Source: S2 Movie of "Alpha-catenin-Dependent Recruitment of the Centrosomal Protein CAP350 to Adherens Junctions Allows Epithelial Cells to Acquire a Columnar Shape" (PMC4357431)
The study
The authors work with MDCKII cells, a dog kidney epithelial line, and ask what CAP350, a microtubule-binding protein known from the centrosome, does in epithelial cells. They lower CAP350 with lentiviruses carrying short hairpin RNAs and examine cell-cell adhesion, microtubules and cell shape.

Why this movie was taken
It is the knockdown half of a pair; S1 Movie shows cells infected with a control lentivirus (mutated hairpin). The cells here received the CAP350 hairpin viruses (versions without GFP) and were transfected with GFP-α-catenin (green), a protein of cadherin-based adhesion complexes. Only transfected cells are expected to be green. Before filming, 4 mM EGTA for 2 h removed calcium to break cell-cell contacts; it was then washed out and normal medium returned. Single panel, live imaging at 37°C with a 63× oil objective. The printed clock runs from 0 to 256 min, which fits one frame every 8 min. No scale bar is seen in the frames supplied.

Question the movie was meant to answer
How do GFP-α-catenin and the contacts between cells behave over time after calcium is restored in cells with reduced CAP350?

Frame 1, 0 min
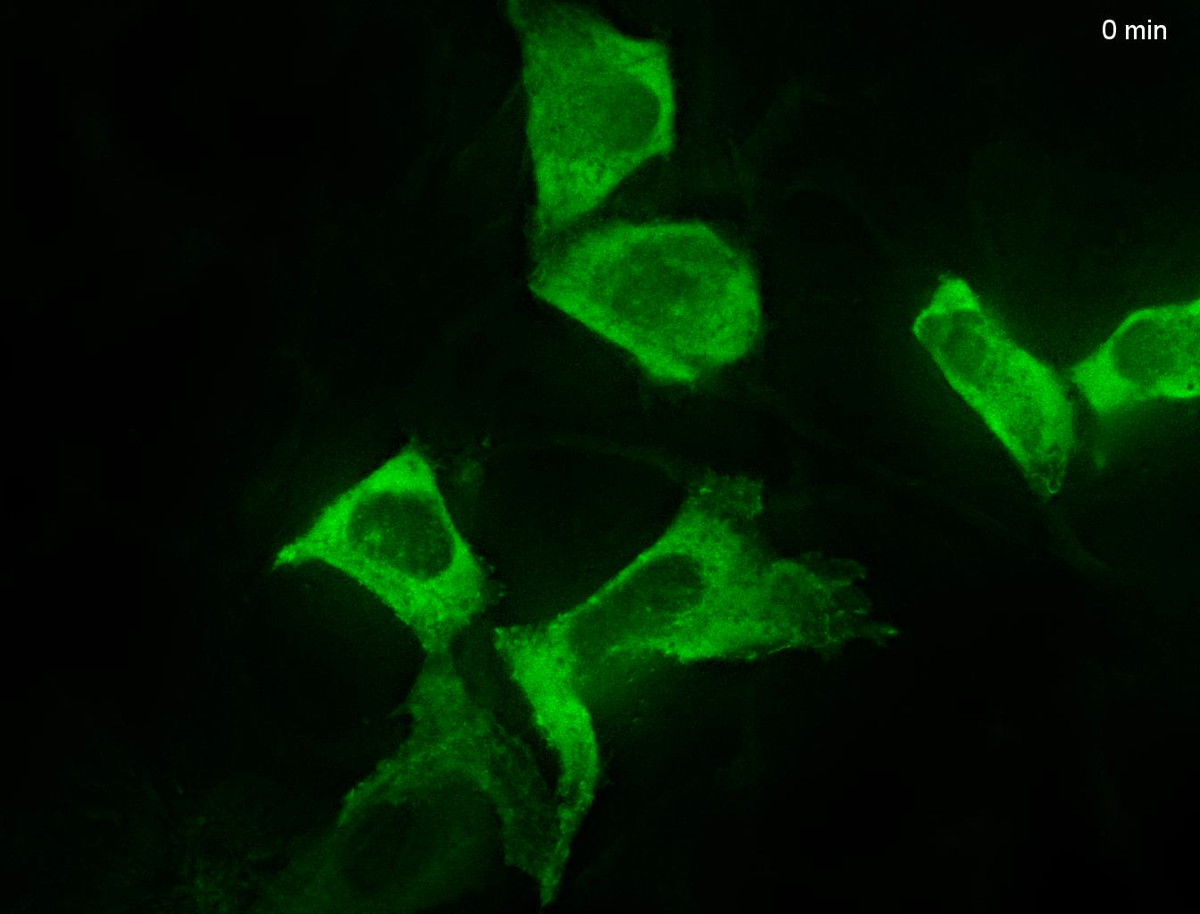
These MDCKII kidney epithelial cells, infected with hairpins against CAP350, have had their contacts taken apart by calcium removal and are about to be tested on rebuilding them. Normally, calcium stiffens the E-cadherin ectodomains so that they bind those of the neighbouring cell; inside, β-catenin links the cadherin tail to α-catenin, which couples the complex to actin. In normal MDCK cells, restoring calcium lets spot-like first contacts spread into continuous belts within a few hours. The test is whether cells low in CAP350 can still gather α-catenin at contacts and zip them up.

At the start, the cells are in a largely disassembled state: GFP-α-catenin fills the cytoplasm, is lower in the nuclei, and forms no bright belt even where two labelled cells lie close, as in the upper pair or where two lower cells nearly touch at their tips. The closest thing to a contact is a thin sheet that the lower-left cell sends through a narrow neck onto a dim cell below; a weak, beaded α-catenin rim already follows that border. It could be a remnant of the old contact or just the ragged edge of the sheet. Part of the cytosolic pool is probably overexpressed protein with no cadherin to bind. The cells are angular and drawn into points, as expected after losing neighbours' support, and the lower central cell spreads a thin, ragged protrusion dotted with small puncta, possibly cadherin–catenin clusters or ruffling membrane. Faint outlines in the dark spaces suggest untransfected cells, so contacts with those neighbours can be judged only from the labelled side.

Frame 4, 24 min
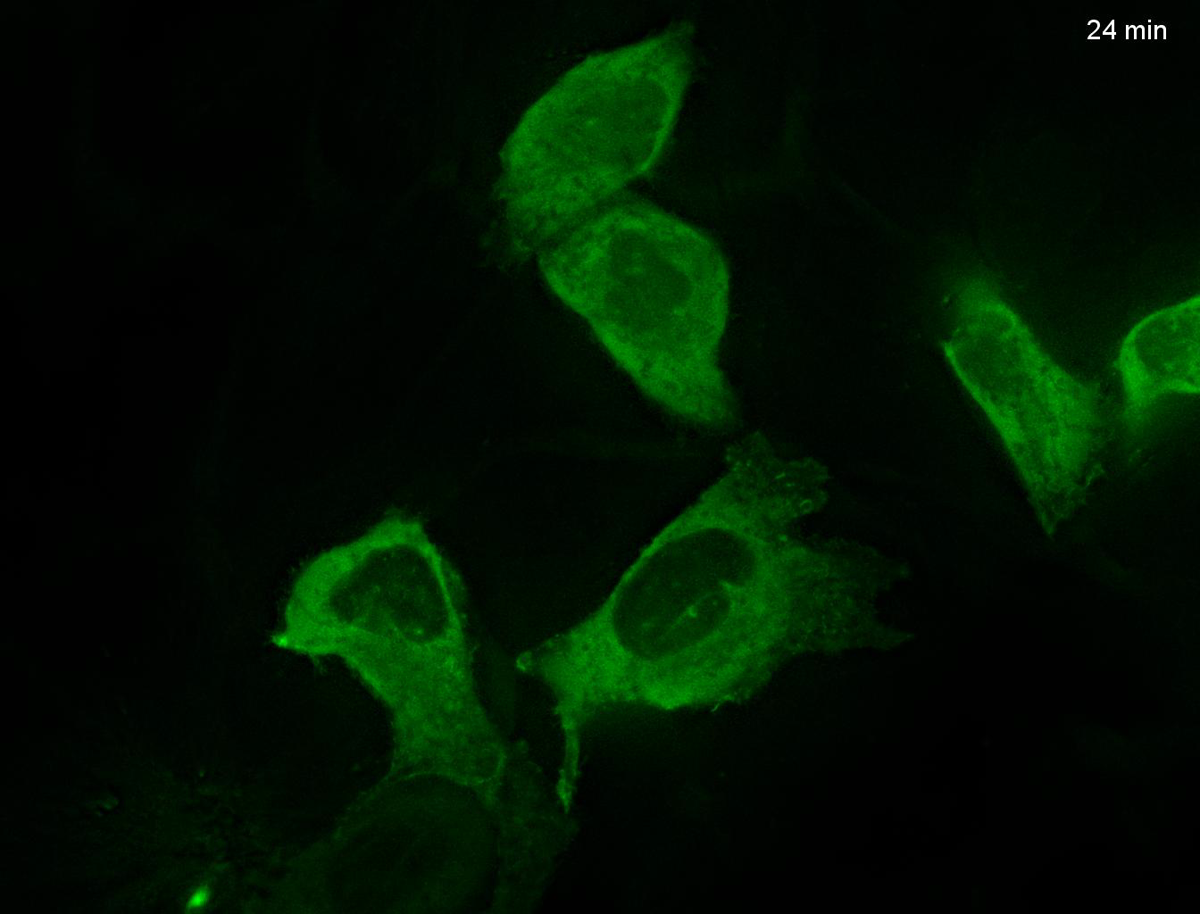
Over the first 24 min of restored calcium, the cells spend their effort on moving and reshaping, and α-catenin has not gathered into a clear belt between any labelled neighbours. The lower central cell pulls in its thick trailing arm, leaving a thin strand, while its body widens and its ragged, punctate protrusions persist. This is probably actomyosin-driven retraction coupled to actin-driven spreading. Its lower-left neighbour moves cytoplasm into the thin sheet that already lay on the dim cell, so that the narrow neck more than doubles in width. The beaded rim along that border sharpens into a thin α-catenin line at 8–16 min and is a weaker curve by 24 min; that could be an early, unstable contact, or just a membrane edge or fold.

The upper two cells now lie flank to flank, yet a dark seam without enriched GFP-α-catenin still separates them. The right-hand pair also stays apart. Proximity has therefore not been enough so far, but this is early, and slow assembly cannot yet be told from failed assembly. The cytoplasm dims by about a fifth in all the bright cells alike, which points to imaging rather than to α-catenin moving to contacts.

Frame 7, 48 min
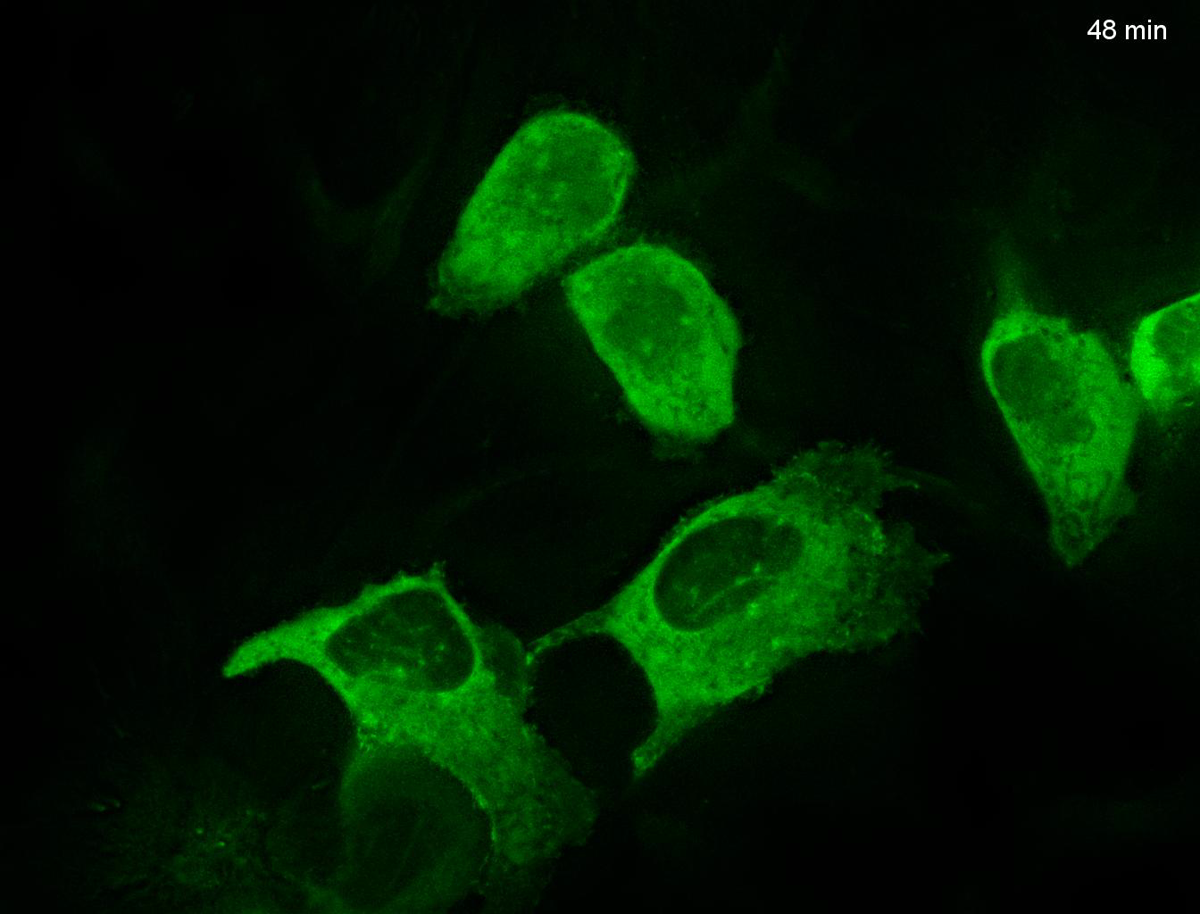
The cells can now make a first touch, but still do not turn it into a belt. By 40 min the lower central cell's short arm has reached the flank of its lower-left neighbour, and at 48 min small GFP-α-catenin puncta mark the meeting point. As the central cell's body shifts away, the arm thins and lengthens without letting go, which suggests a load-bearing attachment, probably nascent cadherin–catenin clusters pulled by actomyosin. Attachment of the arm to the substrate could look similar.

The lower-left cell spreads further over its dim neighbour, and their boundary now carries a beaded line, which strengthens the case for an early contact there. The upper pair does the opposite: the cells retract their points, become compact and slide past each other, keeping a dark seam along a shorter shared flank. The right-hand pair draws closer without a clear α-catenin line. The sudden brightening in all cells at 48 min is probably a focus or exposure change, not recruitment.

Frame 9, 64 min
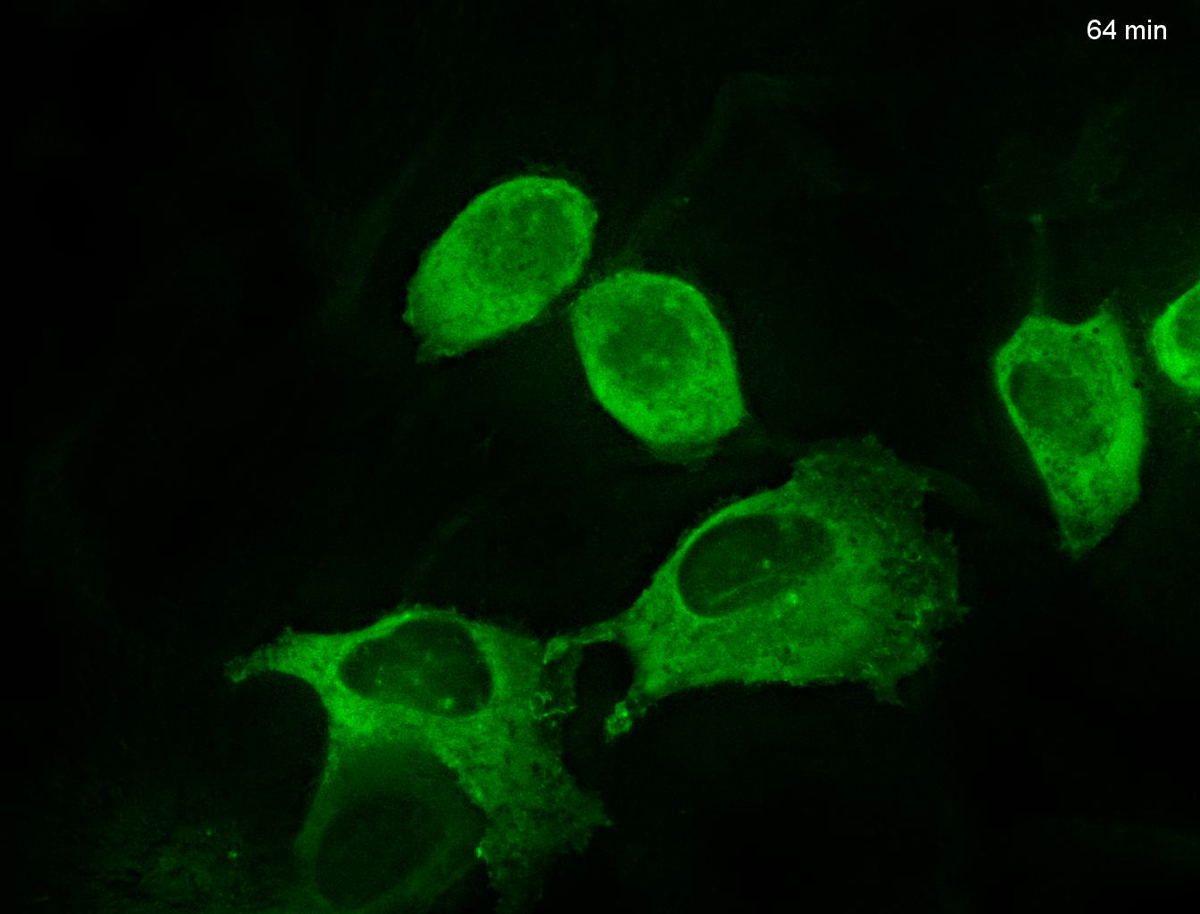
The first touch between the two lower cells is holding and becoming richer in α-catenin, but it stays patchy instead of spreading into a belt. The left cell pushes a ragged lamella toward its partner, narrowing the gap, and short, contorted GFP-α-catenin lines and puncta gather on that flank beside the partner's swollen arm tip. These are probably cadherin–catenin clusters on actin-rich protrusions, though folded membrane could also look bright. The central cell's other arm ends in a similar bright knot with no labelled partner, so such spots alone do not prove adhesion. Along the dim neighbour, α-catenin remains beaded and broken.

The other pairs do not progress: the upper cells round further, meeting only near one corner without enrichment, and the right-hand pair, which had drawn close, parts again while its left member thins an upper process to a strand. At just over an hour, the limiting step looks like contact expansion or stabilisation, but slow assembly remains possible.

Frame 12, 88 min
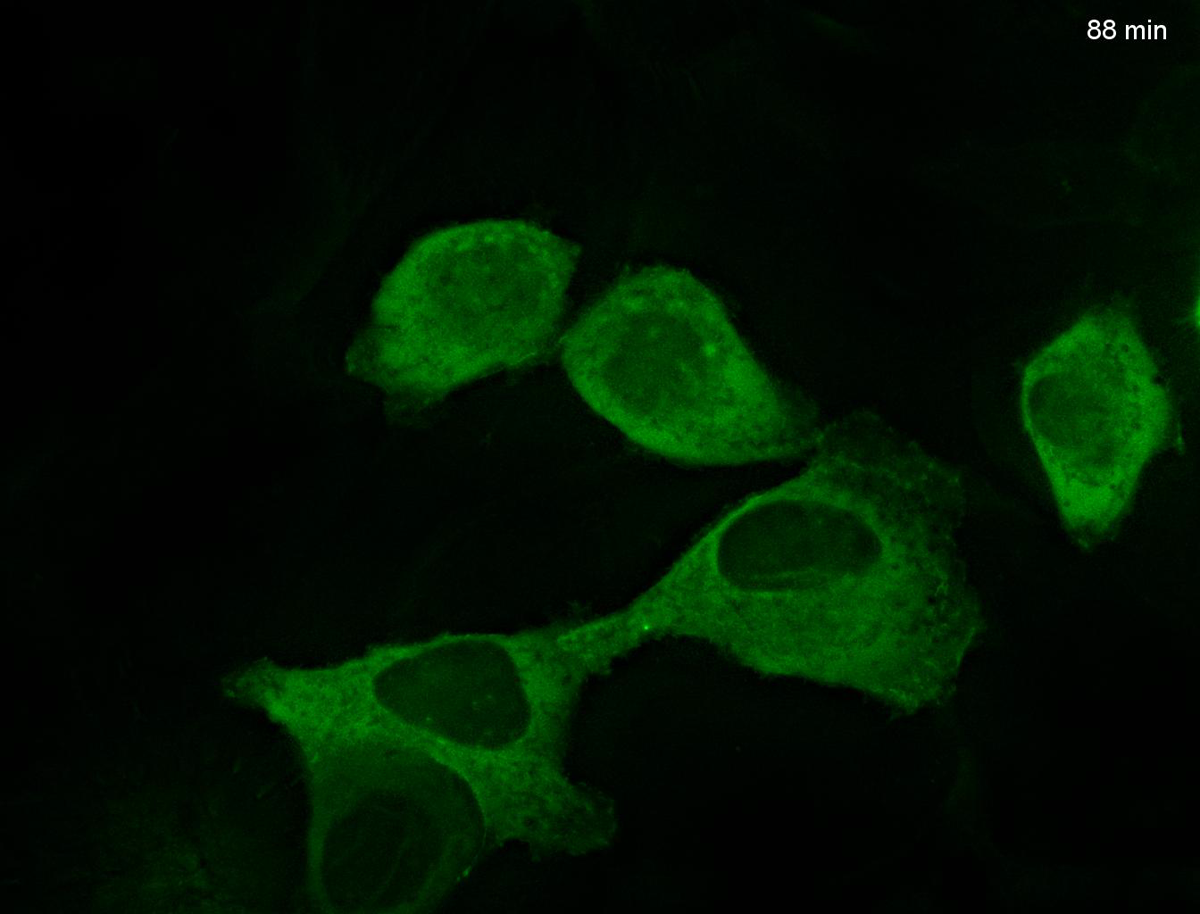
The two lower cells enlarge their contact but do not consolidate it. By 72 min the central cell has filled the gap between its two arms, making one broad process whose knotted tip meets its partner. Contorted α-catenin lines and puncta persist there at 80 min. By 88 min the process overlaps the neighbour as a continuous bridge, yet most of those structures have faded, leaving one bright punctum and no belt across the junction. The enrichment at 64 min was therefore transient, probably because early cadherin–catenin clusters or membrane folds dispersed as the cells slid over each other. General dimming may exaggerate the loss.

Meanwhile, the right-hand cell of the upper pair stretches a point to the central cell's lamella, without an α-catenin line where they meet. That pair also draws closer again, with only a short faint line near the shared corner, while its left member spreads a lamella away from its partner. Cells still find neighbours and keep protruding, so motility is not the obvious limit.

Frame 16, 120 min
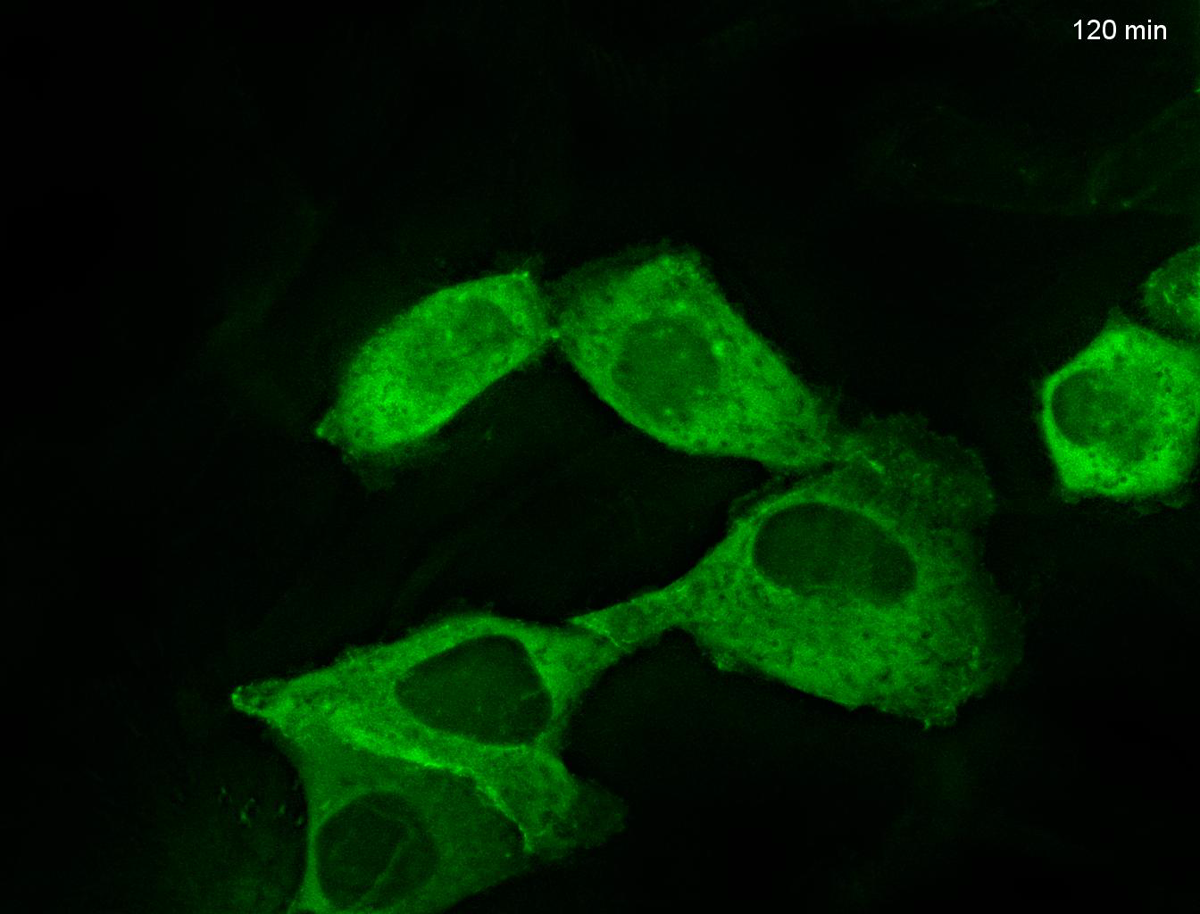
At two hours, the cells can concentrate α-catenin at contacts, but they do so unevenly. The best example is the lower-left cell and its dim neighbour: from 104 min the GFP-α-catenin along their overlap strengthens, and by 120 min it forms a long, irregular, nearly continuous line. It stands out from the adjacent cytoplasm, so the general brightening at 120 min cannot explain it alone. Cadherin–catenin clusters are probably accumulating there, although a ruffled, overlapping edge could contribute.

Elsewhere, contacts stay small. The bridge between the two lower cells holds and regains a short line across the junction. The upper pair touches through a single punctum, clear from 112 min, while the left cell narrows and a dark seam persists beside it. The right upper cell keeps its point on the central cell's lamella, where short, broken streaks appear. The right-hand cells come close again, without a shared line. Recruitment is therefore not abolished; broad, uniform contact expansion still looks limiting.

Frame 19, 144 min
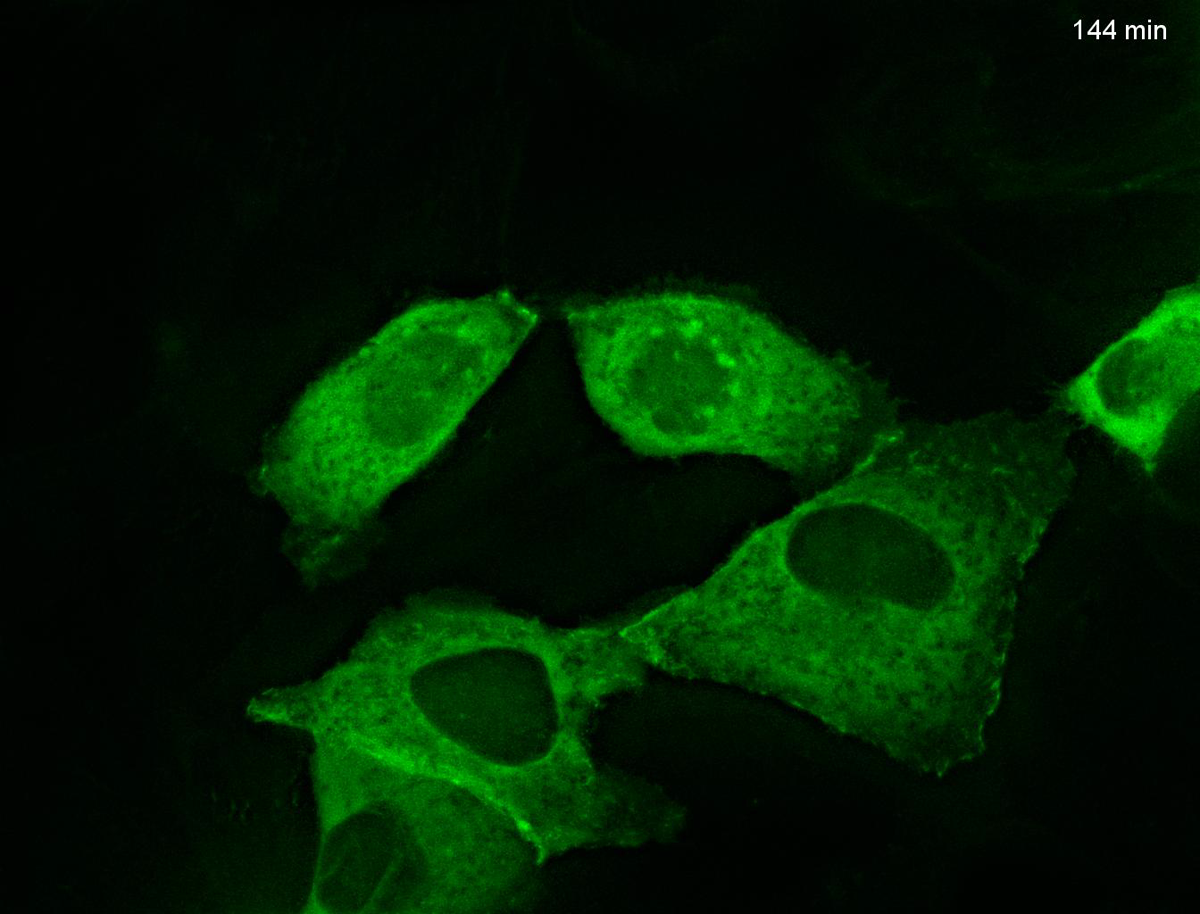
Contacts are being made and lost at the same time, so adhesion does not advance steadily. The upper pair stays joined at a narrow tip until 136 min but separates by 144 min. The left cell keeps α-catenin along its blunt tip while spreading a lamella at its opposite end, so traction probably outpulled a weak junction.

The central cell strengthens α-catenin at two sites: scattered streaks beside the right upper cell give way to a short, brighter line, and the narrow junction with its lower-left neighbour keeps a bright edge. Its far side straightens and gains a beaded border by 136 min; this may be adhesion to an unlabelled neighbour, or a tense, ruffling free edge. The right-hand cell extends a lamella, then a point, toward the central cell, nearly meeting its corner through fine spikes.

The overlap with the dim cell keeps its line without clear further growth. Clusters form and can persist, but most still fail to expand into belts.

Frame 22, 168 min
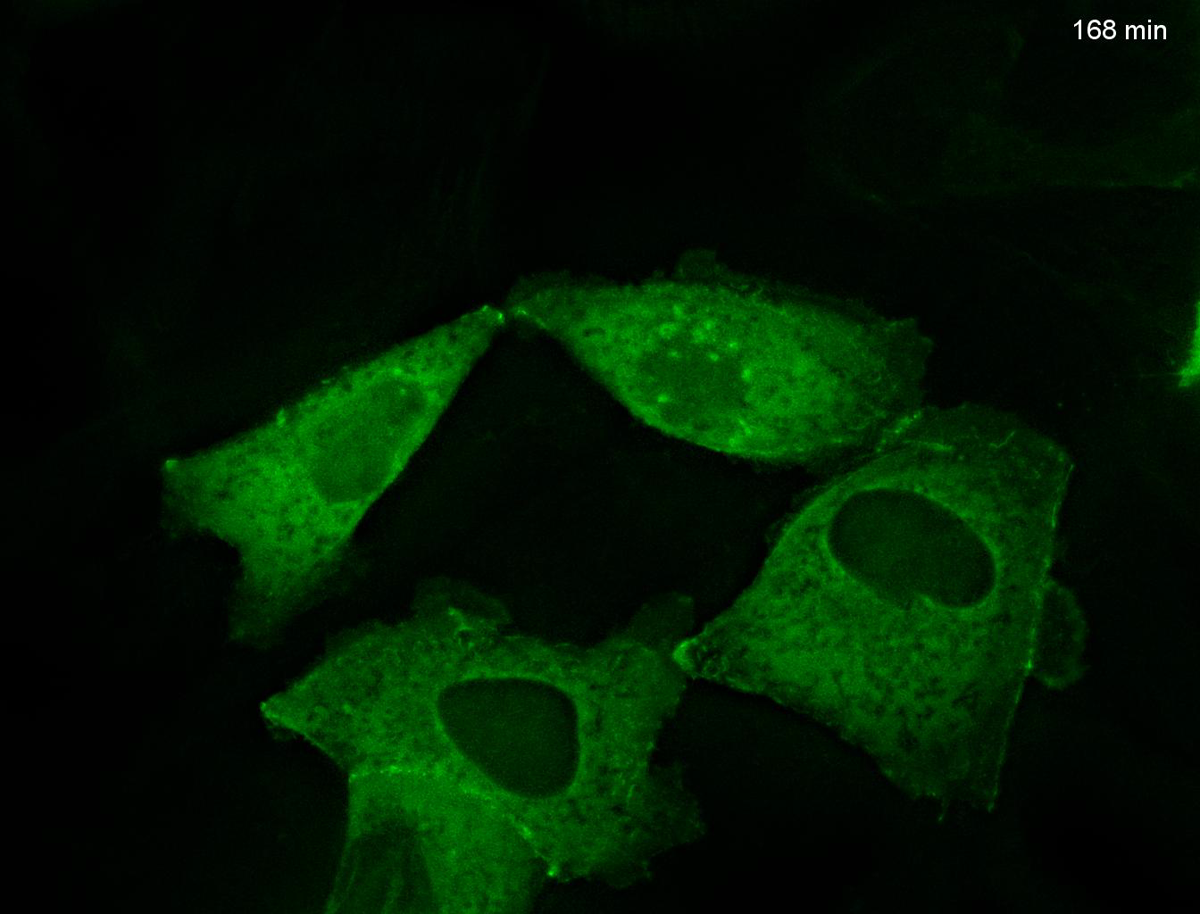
The cells hold adhesion mainly at points, and even the best contact proves reversible. The lower-left cell's line over its dim neighbour is still strong at 152 min, then thins and breaks into beads by 168 min, so the accumulation noted at 120 min has not matured into a stable belt; a flattening fold or focus shift could contribute. Its junction with the central cell narrows to a bright blunt tip, although the lower-left cell broadens and ruffles there.

The upper pair tries again: the right cell extends a point to its partner's tip, and by 168 min α-catenin puncta face each other across almost no gap. The left cell meanwhile stretches and forks away, probably keeping this site under tension. The central cell retains short streaks against the right upper cell, but its potential right-hand partner withdraws. A lamella now pushes past the central cell's beaded far border, so that line need not be its outer edge; an unlabelled contact remains possible.

